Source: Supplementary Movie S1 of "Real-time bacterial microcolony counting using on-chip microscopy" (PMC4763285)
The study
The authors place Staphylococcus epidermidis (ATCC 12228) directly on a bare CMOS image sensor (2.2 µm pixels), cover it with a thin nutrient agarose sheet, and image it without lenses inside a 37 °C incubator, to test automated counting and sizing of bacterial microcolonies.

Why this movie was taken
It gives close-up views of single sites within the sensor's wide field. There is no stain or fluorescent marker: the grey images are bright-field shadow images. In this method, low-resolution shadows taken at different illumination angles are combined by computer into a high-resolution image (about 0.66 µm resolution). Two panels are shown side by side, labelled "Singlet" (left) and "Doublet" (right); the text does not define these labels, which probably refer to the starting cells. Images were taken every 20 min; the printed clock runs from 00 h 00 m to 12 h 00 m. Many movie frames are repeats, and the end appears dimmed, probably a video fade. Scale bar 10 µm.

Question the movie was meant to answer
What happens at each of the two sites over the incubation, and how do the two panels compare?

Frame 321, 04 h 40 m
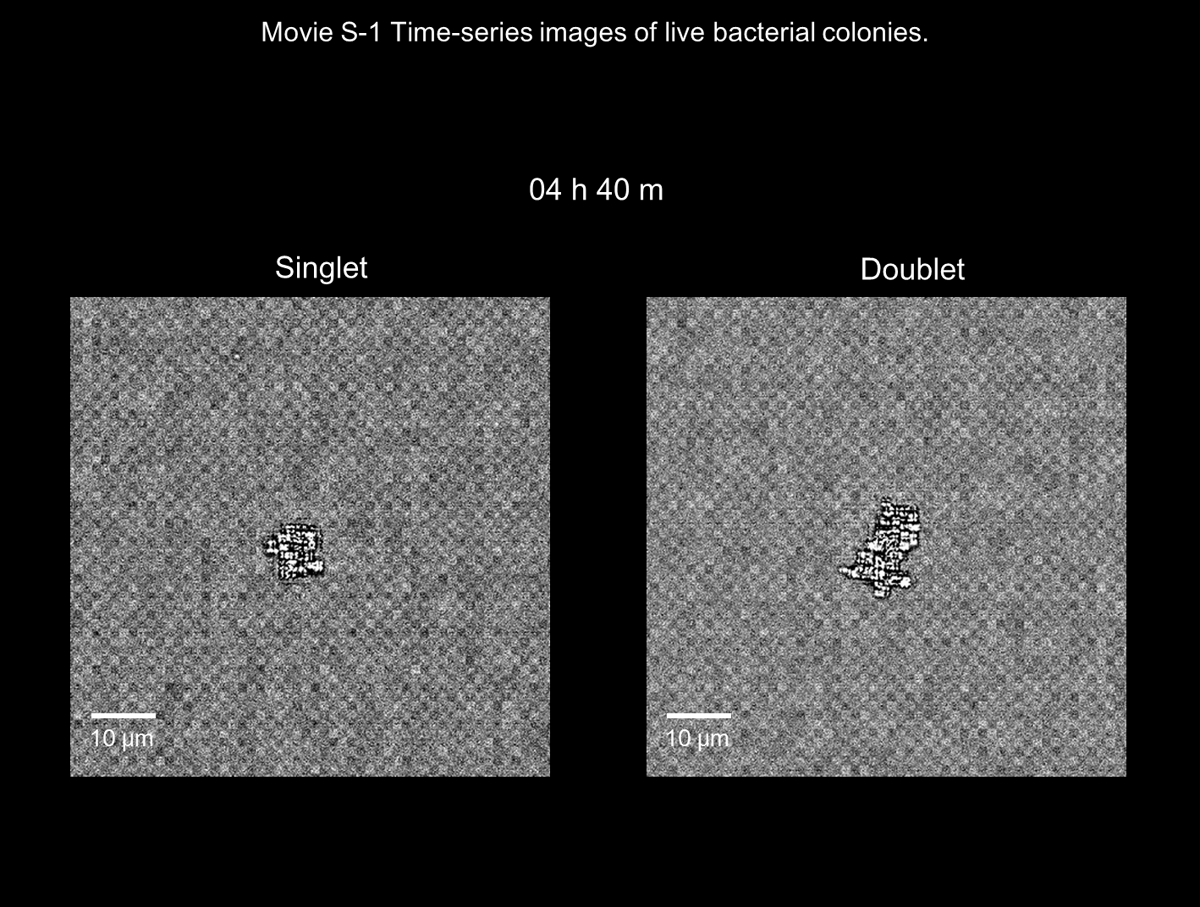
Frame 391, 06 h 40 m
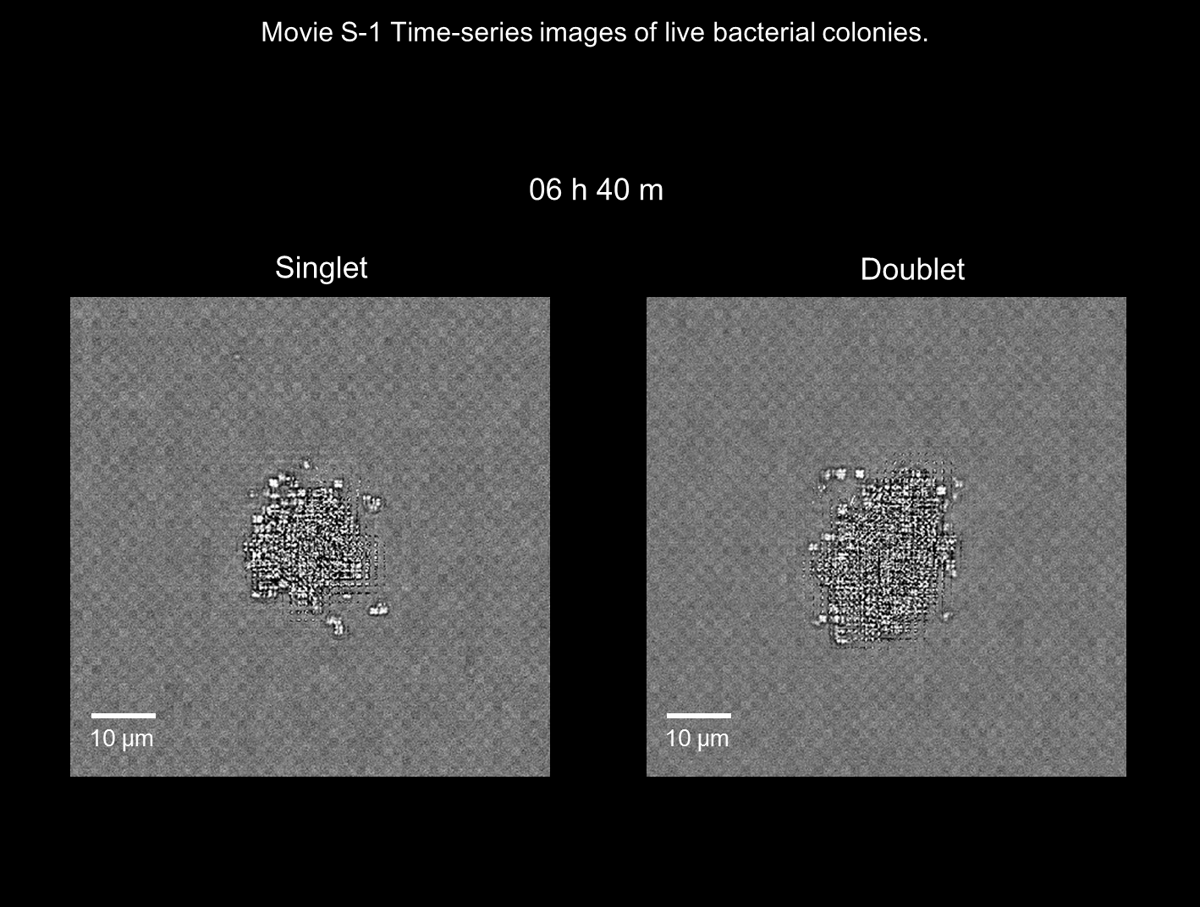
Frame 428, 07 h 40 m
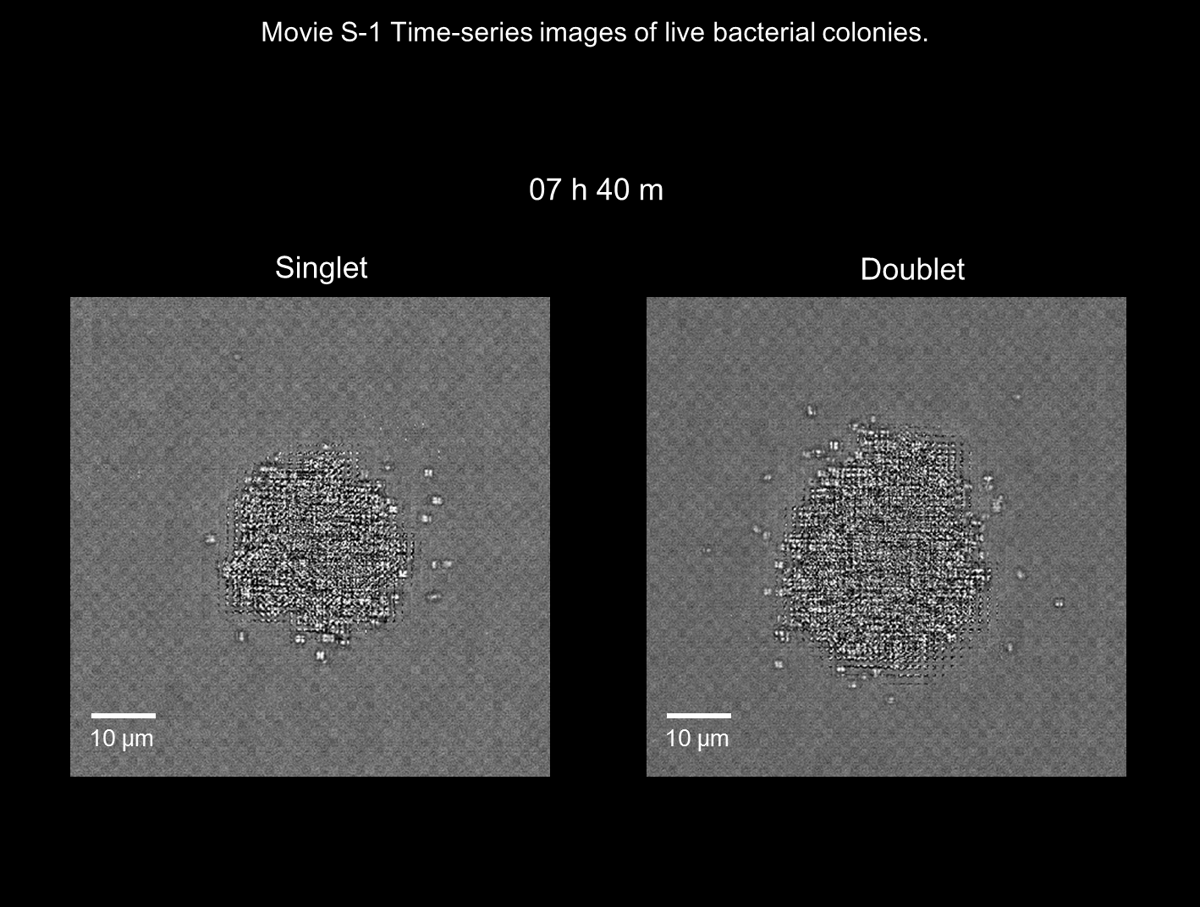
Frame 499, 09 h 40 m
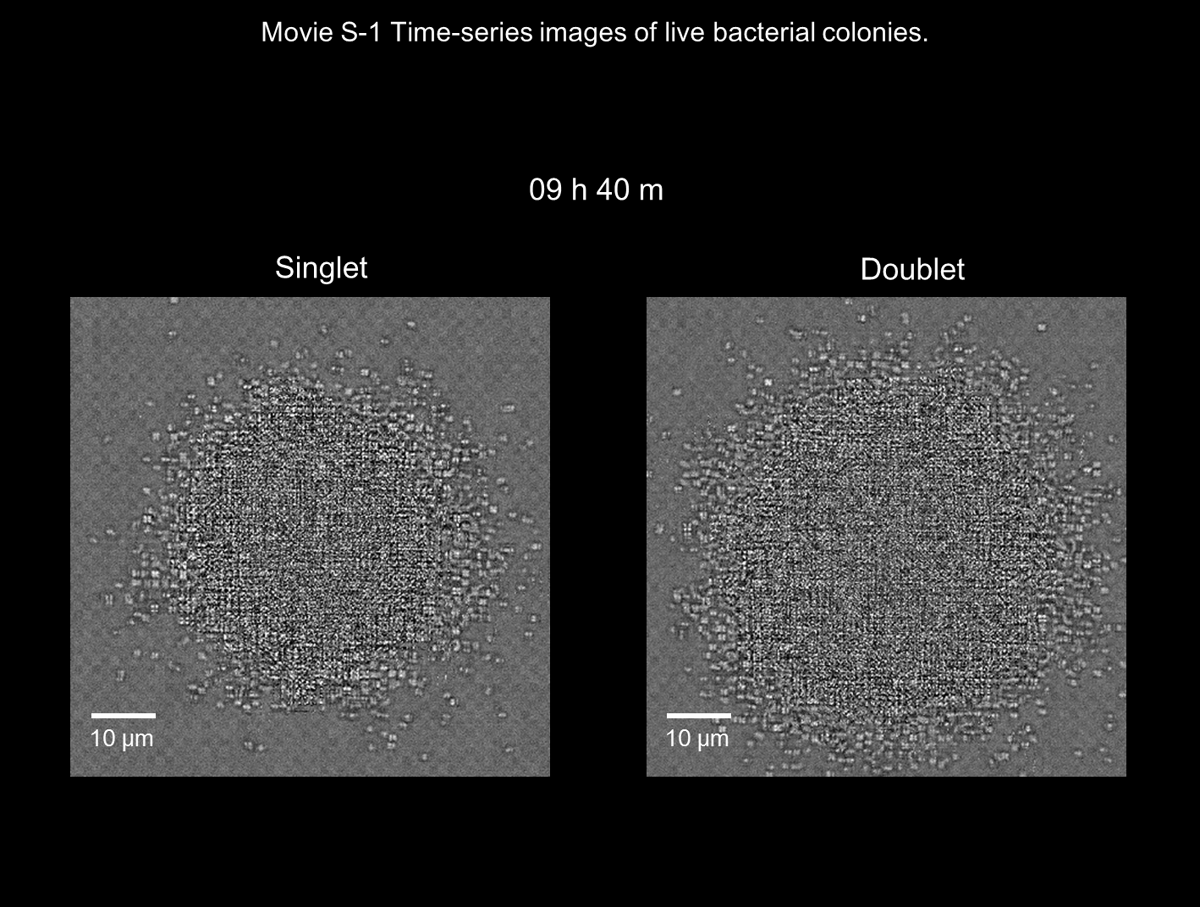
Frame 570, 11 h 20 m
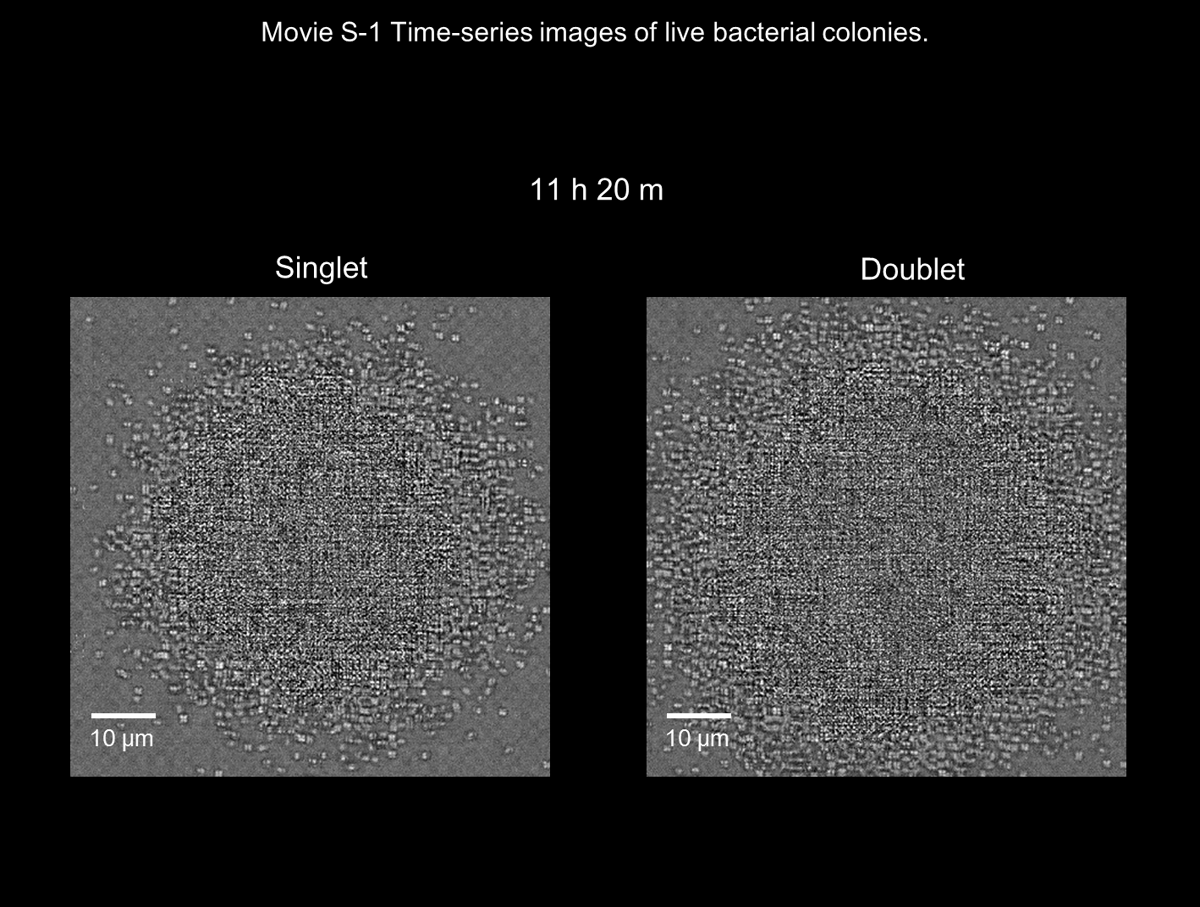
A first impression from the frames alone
Non-motile daughters scatter around both colonies in the same short interval. Seen: at 08 h 00 m both colonies have a fairly sharp edge with a few satellites. By 08 h 40 m many separate bodies surround both, some far beyond contiguous contact. The earlier notes place the jump between 08 h 00 m and 08 h 20 m, roughly threefold at both sites, with a matching change across the wide-field movie. Established: S. epidermidis does not swim. Inference: the colonies differ in size, so a size threshold reached separately by each would be unlikely to coincide. A shared trigger is more likely, such as liquid released under the agarose, a change in gap height, or a population-wide change in cohesion (for example agr-regulated surfactant peptides, which in other staphylococcal work promote detachment and spreading). The scatter is roughly radial, which argues against simple one-way sliding of the sheet.

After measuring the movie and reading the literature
Staphylococci turn up outside colonies and mostly stay
Around both filmed colonies of a skin staphylococcus growing under a gel sheet, single bodies turn up several micrometres outside the edge and mostly stay where they land, sparsely from 5 h 20 min and faster from about 8 h 20 min, which resembles the "darting" long described for this species, although no cell was caught in flight.

What could not be tested comes first. Images are 20 min apart, all colonies were seeded together, and there are no beads, gap heights or mutants. So neither the way cells leave nor a shared trigger can be established here.

The scatter itself is real in both colonies. Satellites go from 25 to 46 to 71 (Singlet) and 40 to 69 to 97 (Doublet) at 8:00, 8:20 and 8:40, with display gain flat from 8:00 to 8:20. Totals climb smoothly, however, 1.8- and 1.7-fold at the named step, so the threefold jump is not confirmed. Arrivals of new isolated bodies do rise then, from 7 to 28 and 15 to 33 per 20 min, 3.6- and 2.0-fold per perimeter. The Doublet effect is modest (p=0.06 per area) and the peaks differ, 8:40 and 9:00.

Two facts were missed. Three bodies appear around each colony at 5:20; all five that I tested were at noise level 20 min earlier. And satellites mostly stay: 63-100% have a match within 5 px after 20 min, against 0-16% for rotated positions. They lie in all directions. A sliding sheet or lasting current does not fit.

This resembles darting, reported for S. epidermidis: growth overcomes adhesion and ejects cells a short distance, repeatedly (PMC5501909). I put it at about 0.5. Against it, historical darting gives aggregates and empty strips on open agar, and spill from a thickened colony would look similar.

Is timing shared? In one pair, the Singlet halo lags by 11-13 min at four of five thresholds while size lags by 39-50 min; at the lowest threshold the two are closer, 22 and 31 min. In Movie S2, density at 8:20 is unrelated to radius in ten colonies (rho 0.14, p=0.70) and rises in nine of ten, but it rises in six to ten of ten at neighbouring steps too, and tends to follow radius by 9:00 (rho 0.55, p=0.10). Only one of three S2 onset thresholds separates age from size, S2 noise falls over the same period, and correlation between panels vanishes after cubic detrending. A pure size threshold is disfavoured, not excluded; a trigger is not shown.

The paper's text does not discuss scatter. Fig. 2 shows satellites at 6 h and a halo at 12 h; Fig. 3 shows fuzzier colonies by 10 h. Its supplementary PDF was unavailable. What is left as new is modest: landed bodies that persist, counted under a gel sheet, with suggestive timing. Staggered seeding on one chip, imaged every 30 s, would decide.

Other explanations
1. Physical trigger common to the chip (liquid film, gap height, temperature): about 0.2 as main cause of the rise. FOR: rate rises in the same interval in 2 of 2 colonies; first satellites coincide at 5:20 in 2 of 2. AGAINST: totals rise smoothly for two hours; peaks differ (8:40, 9:00); S2 is not special at 8:20; settled satellites stay (76-88% across 8:00-8:40), against strong flow or sheet sliding. No bead or gap test possible.
2. agr / surfactant-peptide change in cohesion: about 0.1. FOR: S. epidermidis has agr and PSMs and can spread (PMC11323471). AGAINST: not measured; not separable from age; in the papers opened spreading was on soft gels (0.24-0.34% agar; S. aureus none at 0.35-0.4% agarose), here 1.5% agarose. No mutant available.
3. Size threshold in each colony: about 0.1. FOR: late S2 trend with radius (rho 0.55, p=0.10); two S2 thresholds do not exclude it. AGAINST: unequal halo and size lags (1 pair) and rho 0.14 at 8:20.
4. Detection, focus or display artefact: about 0.03 for S1. AGAINST: z 13-20 at 5 of 5 tested early sites, flat gain at 8:00-8:20. FOR, in S2 only: field noise falls 16.0, 13.6, 12.3, 11.2 over 7:20-8:20, so its synchrony may be partly optical.
5. Cells spilling from a thickened colony into a liquid wedge, or floating cells settling nearby: about 0.07. FOR: sudden appearance, all directions. AGAINST: field background away from S2 colonies has no specks from 7:40, so a general rain of cells is unlikely; spill cannot be told from ejection at this sampling.

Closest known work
NEAREST: PMC5501909 (opened), review of staphylococcal motility. Same: species, and growth ejecting cells short distances repeatedly as the colony expands. Differs: aggregates with empty strips, no confinement, no timing between colonies; it calls darting poorly studied. Left as new here: persistence of landed bodies and arrival counts in 2 colonies under a gel sheet; timing only suggestive.
PMC11323471 (opened): quotes Henrichsen 1972 on S. epidermidis darting (6 um/min) and studies mucin and agr-PSM spreading on 0.3% agar; different scale and surface. Henrichsen 1972 was searched for, not found, not opened.
PMC4683532 (opened): S. aureus comets; defines darting as sporadic short ejection.
PMC4850448 (opened): S. aureus extracts water, floats, spreads on soft agarose, not at 0.35-0.4%.
PMC5378366 (opened): lensless imaging of S. epidermidis colonies; passages read do not mention satellites.
PMC4208374 (abstract only): E. coli planar-to-bulk transition under agarose.

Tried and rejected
First segmentation, at a fixed grey level, filled early frames with noise and broke up late Doublet cores; replaced by density-based cores and background-scaled peaks. A check also returned false peaks on scale-bar text (excluded above); a few such hits may remain in checks, while a check excludes that corner. The Doublet halo reaches the panel edge from about 9:00, so later counts are cut off. S2 colonies 6 and 9 merge at 9:20 and were not used after that. One-way sliding rejected: 10 of 10 direction tests show no bias. Shared fine structure between panels not supported after cubic detrending.

